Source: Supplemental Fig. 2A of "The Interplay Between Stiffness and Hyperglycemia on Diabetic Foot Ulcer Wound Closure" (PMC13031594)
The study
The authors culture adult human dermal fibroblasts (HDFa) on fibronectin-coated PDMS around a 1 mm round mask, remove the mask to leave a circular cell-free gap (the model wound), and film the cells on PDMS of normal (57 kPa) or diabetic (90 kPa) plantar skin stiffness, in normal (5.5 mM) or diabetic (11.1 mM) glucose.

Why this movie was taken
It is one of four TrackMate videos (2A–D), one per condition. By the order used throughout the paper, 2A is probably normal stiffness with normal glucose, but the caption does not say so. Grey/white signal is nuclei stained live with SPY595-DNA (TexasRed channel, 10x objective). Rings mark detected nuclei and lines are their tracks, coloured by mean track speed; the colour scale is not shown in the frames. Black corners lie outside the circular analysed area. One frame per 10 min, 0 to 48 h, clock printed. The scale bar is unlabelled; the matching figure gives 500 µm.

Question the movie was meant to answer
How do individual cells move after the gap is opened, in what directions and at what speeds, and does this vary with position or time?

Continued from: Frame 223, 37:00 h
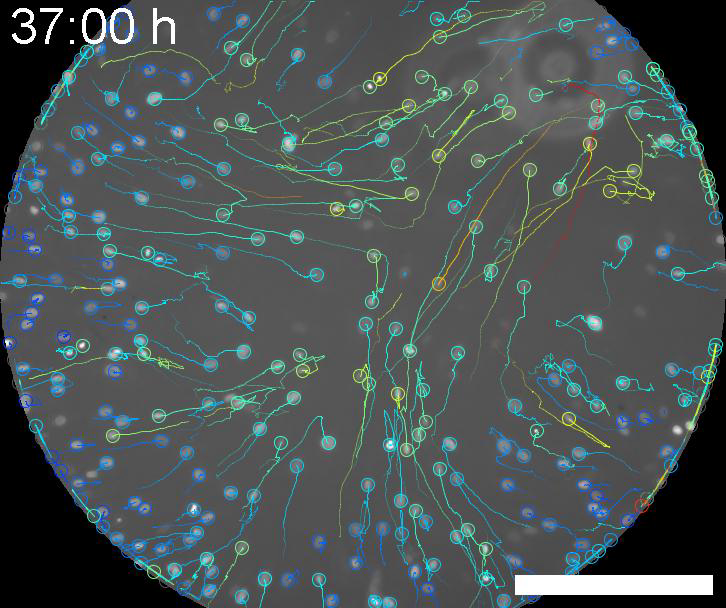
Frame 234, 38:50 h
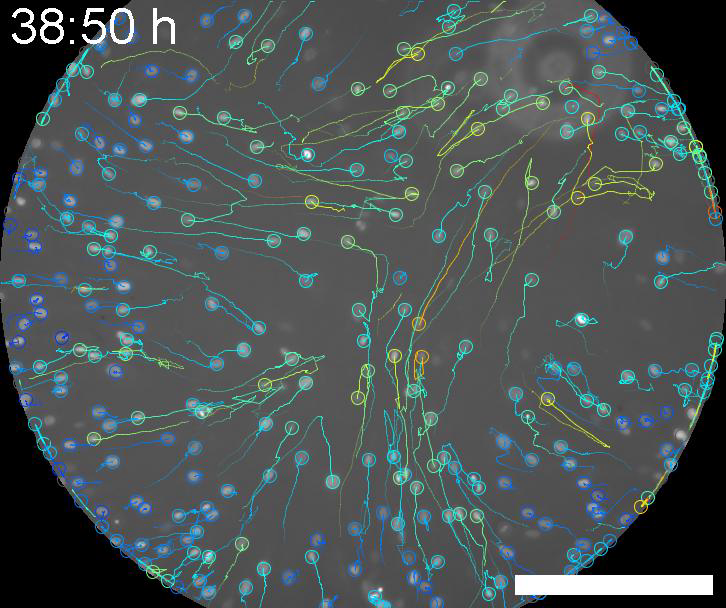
The fibroblasts at the edge of the left-centre gap are now retreating or stalling as often as they advance, so the gap persists despite free space. Both daughters of the left-front leader go back: one runs rimward about 100 µm, at 55 µm/h, and the other slips back about 40 µm. While it does so, a cell from behind passes it with nuclei some 30 µm apart and takes its place at the edge; the slipping daughter merely loses its ring. Neither daughter brightens again, so another mitosis is not the cause. An upper-left neighbour also heads rimward at about 50 µm/h.

Above the gap, sisters run opposite ways until about 215 µm apart. A daughter of the leader that turned beside the stream backtracks toward the two trail followers, which slow to 10 and 20 µm/h. Contact inhibition could explain this, with their nuclei still about 110 µm apart.

Two stream cells divide by 37:20 and 37:40. The first pair's daughters drift outward together, then one turns back inward. A left-front cell backs up about 80 µm while brightening, probably another mitosis. Diagonal traffic continues both ways at 45 to 60 µm/h.

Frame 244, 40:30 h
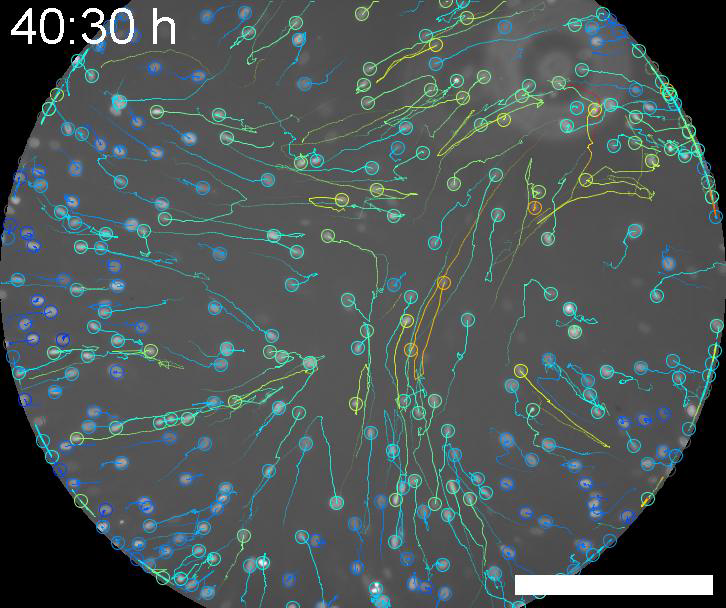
The fibroblasts still fail to claim the left-centre gap, because its front cells retreat or stall. At the leading edge, the daughter that slipped back earlier and the cell that passed it now sit about 30 µm apart and both end further back, by roughly 25 to 35 µm, without either dividing. The withdrawing daughter keeps going at about 50 µm/h. A neighbour takes over the lead, advancing about 50 µm, but stalls after 40:00.

Above the gap, the backtracking daughter still heads rimward at about 30 µm/h, and the two trail followers gain no ground as a pair, as mutual contact inhibition would predict. One separated sister turns inward again at about 45 µm/h, so the division-driven heading is temporary.

In the stream, two opposing cells pass at 39:20 with nuclei some 35 µm apart. The outward-bound one averages about 115 µm/h, while the other continues but slows.

The lower-left bright nucleus and the long-bright right-side one both split by 39:20. On the upper left, two nuclei overlap by 40:30, but both were already present and they approached from opposite sides, so that bright cluster is a crossing rather than a division.

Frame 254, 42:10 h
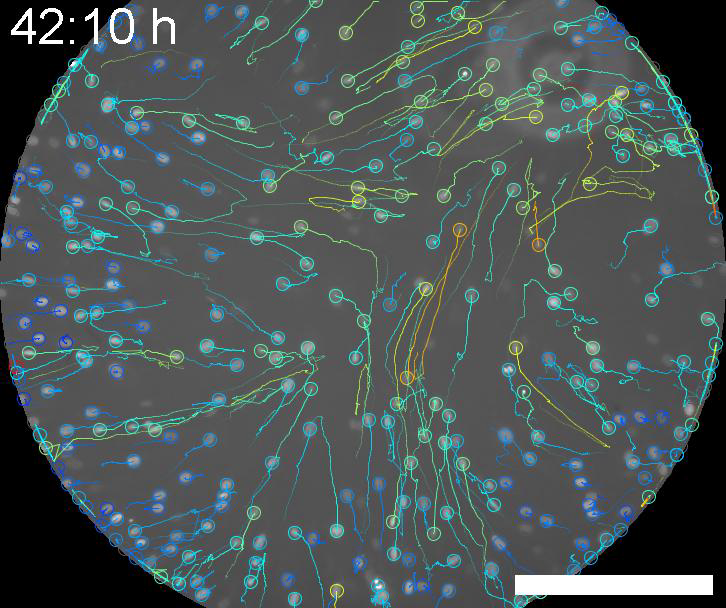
The fibroblasts still leave the left-centre gap open, because sideways moves and retreats cancel most advances. The new front cell slides about 40 µm along the edge, while the two cells side by side behind it slip further rimward. Above them, the backtracking daughter keeps heading rimward at about 40 µm/h. One trail follower now retreats before it at about 25 µm/h and the other turns into the gap, strengthening the case for contact inhibition, although cell edges are unseen. From the lower left, two cells advance at 35 to 40 µm/h, while the withdrawing daughter slows to roughly 30 µm/h and loses its ring beside an almost stationary neighbour; the nuclei farther along the old path are other cells that were already there.

On the right, the sisters that split by 39:20 separate from roughly 60 to 150 µm. One nearly overlaps an oncoming nucleus, yet both continue past. Diagonal traffic persists, outward at about 80 µm/h and inward at about 40.

A right-side nucleus brightens, perhaps entering mitosis. In the upper-right crowd, one fast track probably swaps nuclei, so its speed is unreliable.

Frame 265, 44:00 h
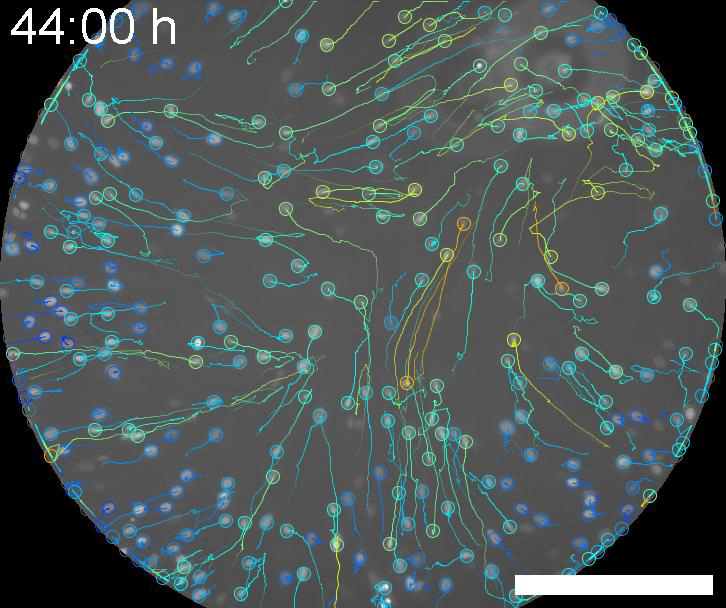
The fibroblasts still leave the left-centre gap open, though its lower edge is advancing again. One cell from the lower left joins the front at about 35 µm/h and the front cell creeps on at about 25. The two side-by-side cells behind them part, both heading rimward but at unequal speeds, about 45 and 15 µm/h, and a neighbour backs up slightly and is bright by 43:40, probably entering mitosis.

Above the gap, the backtracking daughter veers aside and its retreating trail follower turns inward again, about 90 µm away. Recovery once the head-on approach ends fits contact inhibition. Yet farther toward the upper middle, two opposing cells pass almost nucleus to nucleus at roughly 80 and 45 µm/h without reversing, so repulsion depends on context, perhaps on alignment.

In the diagonal stream, an outward leader nearly stops and its follower, at about 55 µm/h, closes from 170 to 90 µm behind.

A bottom cell brightens by 42:30 and divides by 43:20. One daughter moves inward; the other drifts rimward and by 44:00 overlaps a recruit arriving from below at about 65 µm/h.

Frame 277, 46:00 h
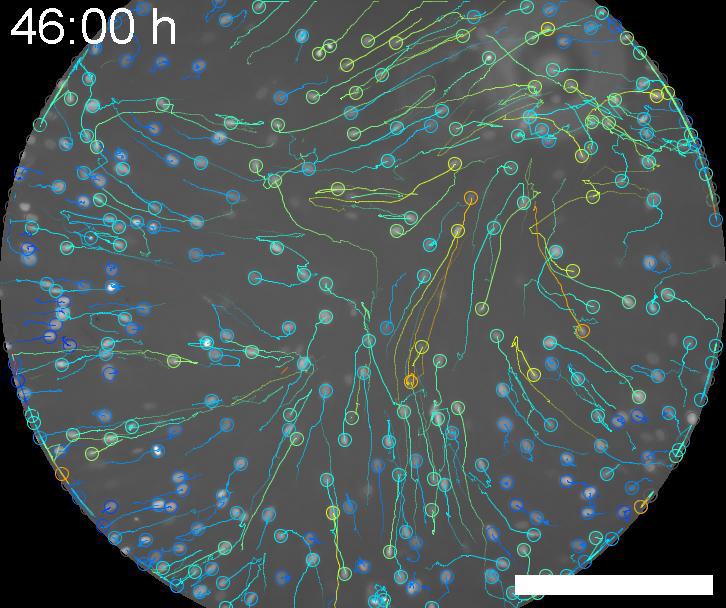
The fibroblasts are hardly tightening the left-centre gap, while persistent two-way traffic continues beside it. The front cell advances at only about 20 to 25 µm/h and another lower-edge cell at about 30, but the recent joiner stalls, a neighbour seems to retreat as two cells approach, and the cell bright since 43:40 has not clearly split.

In the diagonal stream, opposing cells pass at 44:40 with nuclei about 50 µm apart. The inward one then surges to about 150 µm/h before slowing to 35, while the outward one keeps near 60. The stalled outward leader resumes and its follower stays about 90 µm behind, so catching up caused no reversal. On the right, one cell backtracks along its own path at about 50 µm/h as a neighbour takes its place, suggesting re-polarisation rather than blockage.

A top nucleus brightens by 45:20 and is a pair by 46:00. At the bottom, the recruit and the rimward daughter separate after overlapping, one going inward and one rimward until about 155 µm apart; with no third nucleus appearing, this is most simply two opposing cells passing, not a new division. A bright left-side nucleus backs up before splitting, repeating the pre-division retreat.

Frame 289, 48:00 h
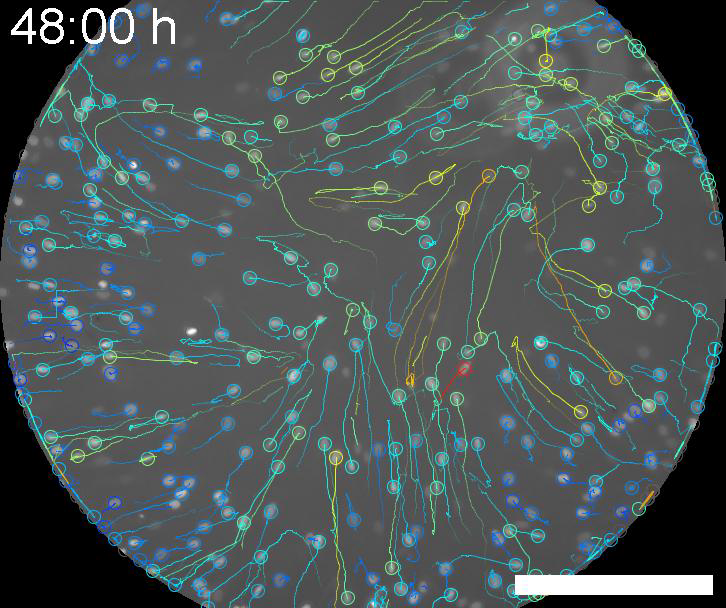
The fibroblasts end the movie scattered across the gap, with its left-centre still sparse because outward movement and division offset advance. On its rimward side, two cells retreat at about 80 and 50 µm/h, while upper-left neighbours enter at about 40. The lower-edge front cell brightens by 46:20 and is a doublet by 47:00. The nearby cell bright since 43:40 has still not split; its nucleus becomes more compact and shifts erratically, so mitotic arrest or death now seems likelier than the ordinary mitosis I proposed.

Near the centre, a nucleus beside a bright spot, possibly a new daughter, jumps about 60 µm in 20 minutes, then nearly stalls; that burst inflates its short track's mean speed. Nearby, a right-side cell turns aside as a stream cell approaches within about 40 µm, consistent with contact inhibition or alignment.

At the bottom, the recruit and the daughter it passed end about 355 µm apart, one nucleus moving inward at 70 µm/h, the other rimward at 30. The diagonal outward pair stays 90 to 105 µm apart. Across 48 h, free space biased entry, but encounters, probable path guidance and division repeatedly reset direction and speed.

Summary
Adult dermal fibroblasts repopulated this model wound mainly by crawling in as individuals, with division adding cells later. In other work, such cells move by actin-driven protrusion, integrin grip on fibronectin and myosin-driven retraction; only nuclei are labelled here. The gap was nearly empty at 00:00, and inward movement was clear by 03:00. A few persistent leaders crossed open space and reached the middle by 13:30, while most rim cells advanced slowly and recruits entered from outside. The first convincing division appeared by 09:30, and the upper-left scout divided far ahead of the front by 16:20. From about 20:50 cells reused one another's paths, and by 28:40 two-way streams crossed the centre. The left front advanced at about 20 to 25 µm/h until about 26:00, but from about 33:00 its net advance was close to zero, as division, retreat and stalling offset entry into the left-centre gap. At 48:00 nuclei were scattered across the wound, with left-centre still sparse. Closure as judged by cell edges cannot be assessed.

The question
The movie answers this partly. Direction is clear: entry is biased inward from all sides (03:00, 13:30), then becomes locally aligned, two-way and sometimes rimward (28:40, 38:50, 48:00). Among followed nuclei inside the rim, about nine in ten had moved inward in each interval to 13:30, but only about half to two thirds after 33:00. Speed varies with position: the typical nucleus netted only about 10–15 µm/h, front-row rim cells about 10–35, early leaders 70–95, and stream cells usually 40–80 with bursts above 100. It also varies within cells, which pause, turn and divide. Typical net speed showed no clear time trend, so the main change was loss of inward bias, although density and location change together. Absolute speeds depend on an uncertain scale; lost tracks, identity swaps and false boundary detections bias track means. One movie cannot reveal stiffness or glucose effects.

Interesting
1. Fibroblasts reused earlier paths and formed two-way streams (20:50–48:00). Individual retracings are clear, but the population effect is modest: at 20:50–26:10, 21% of fast-moving positions lay within 15 µm of trails over 2 h old, against 14% for displaced trails. Pioneers may leave matrix or contacts that guide followers. Track bundles also appear in companion video 2B, so they are not unique to this dish. Label fibronectin, actin and membranes, block fibronectin assembly, and compare real with randomised tracks.

2. Several cells stalled or slipped back before dividing, and daughters often lost the mother's heading (16:20, 34:50–38:50), though not always (32:50). Adhesion loss at mitosit entry (PMC9106588) could make proliferation slow advance locally. I am confident of the pattern in several cells, but not of its net cost. Film paxillin with a cell-cycle reporter, then inhibit division and measure filling.

3. Some opposing cells retreated or turned, while others passed with nuclei 20–50 µm apart (29:50–46:00). In collisions on narrow adhesive stripes, reversal, sticking and walking past are all known outcomes (PMC5161303). Contact inhibition may depend on alignment. Confidence is moderate because cell edges are unseen. Image membranes, classify encounters by angle and density, and use micropatterned lines to force head-on collisions.

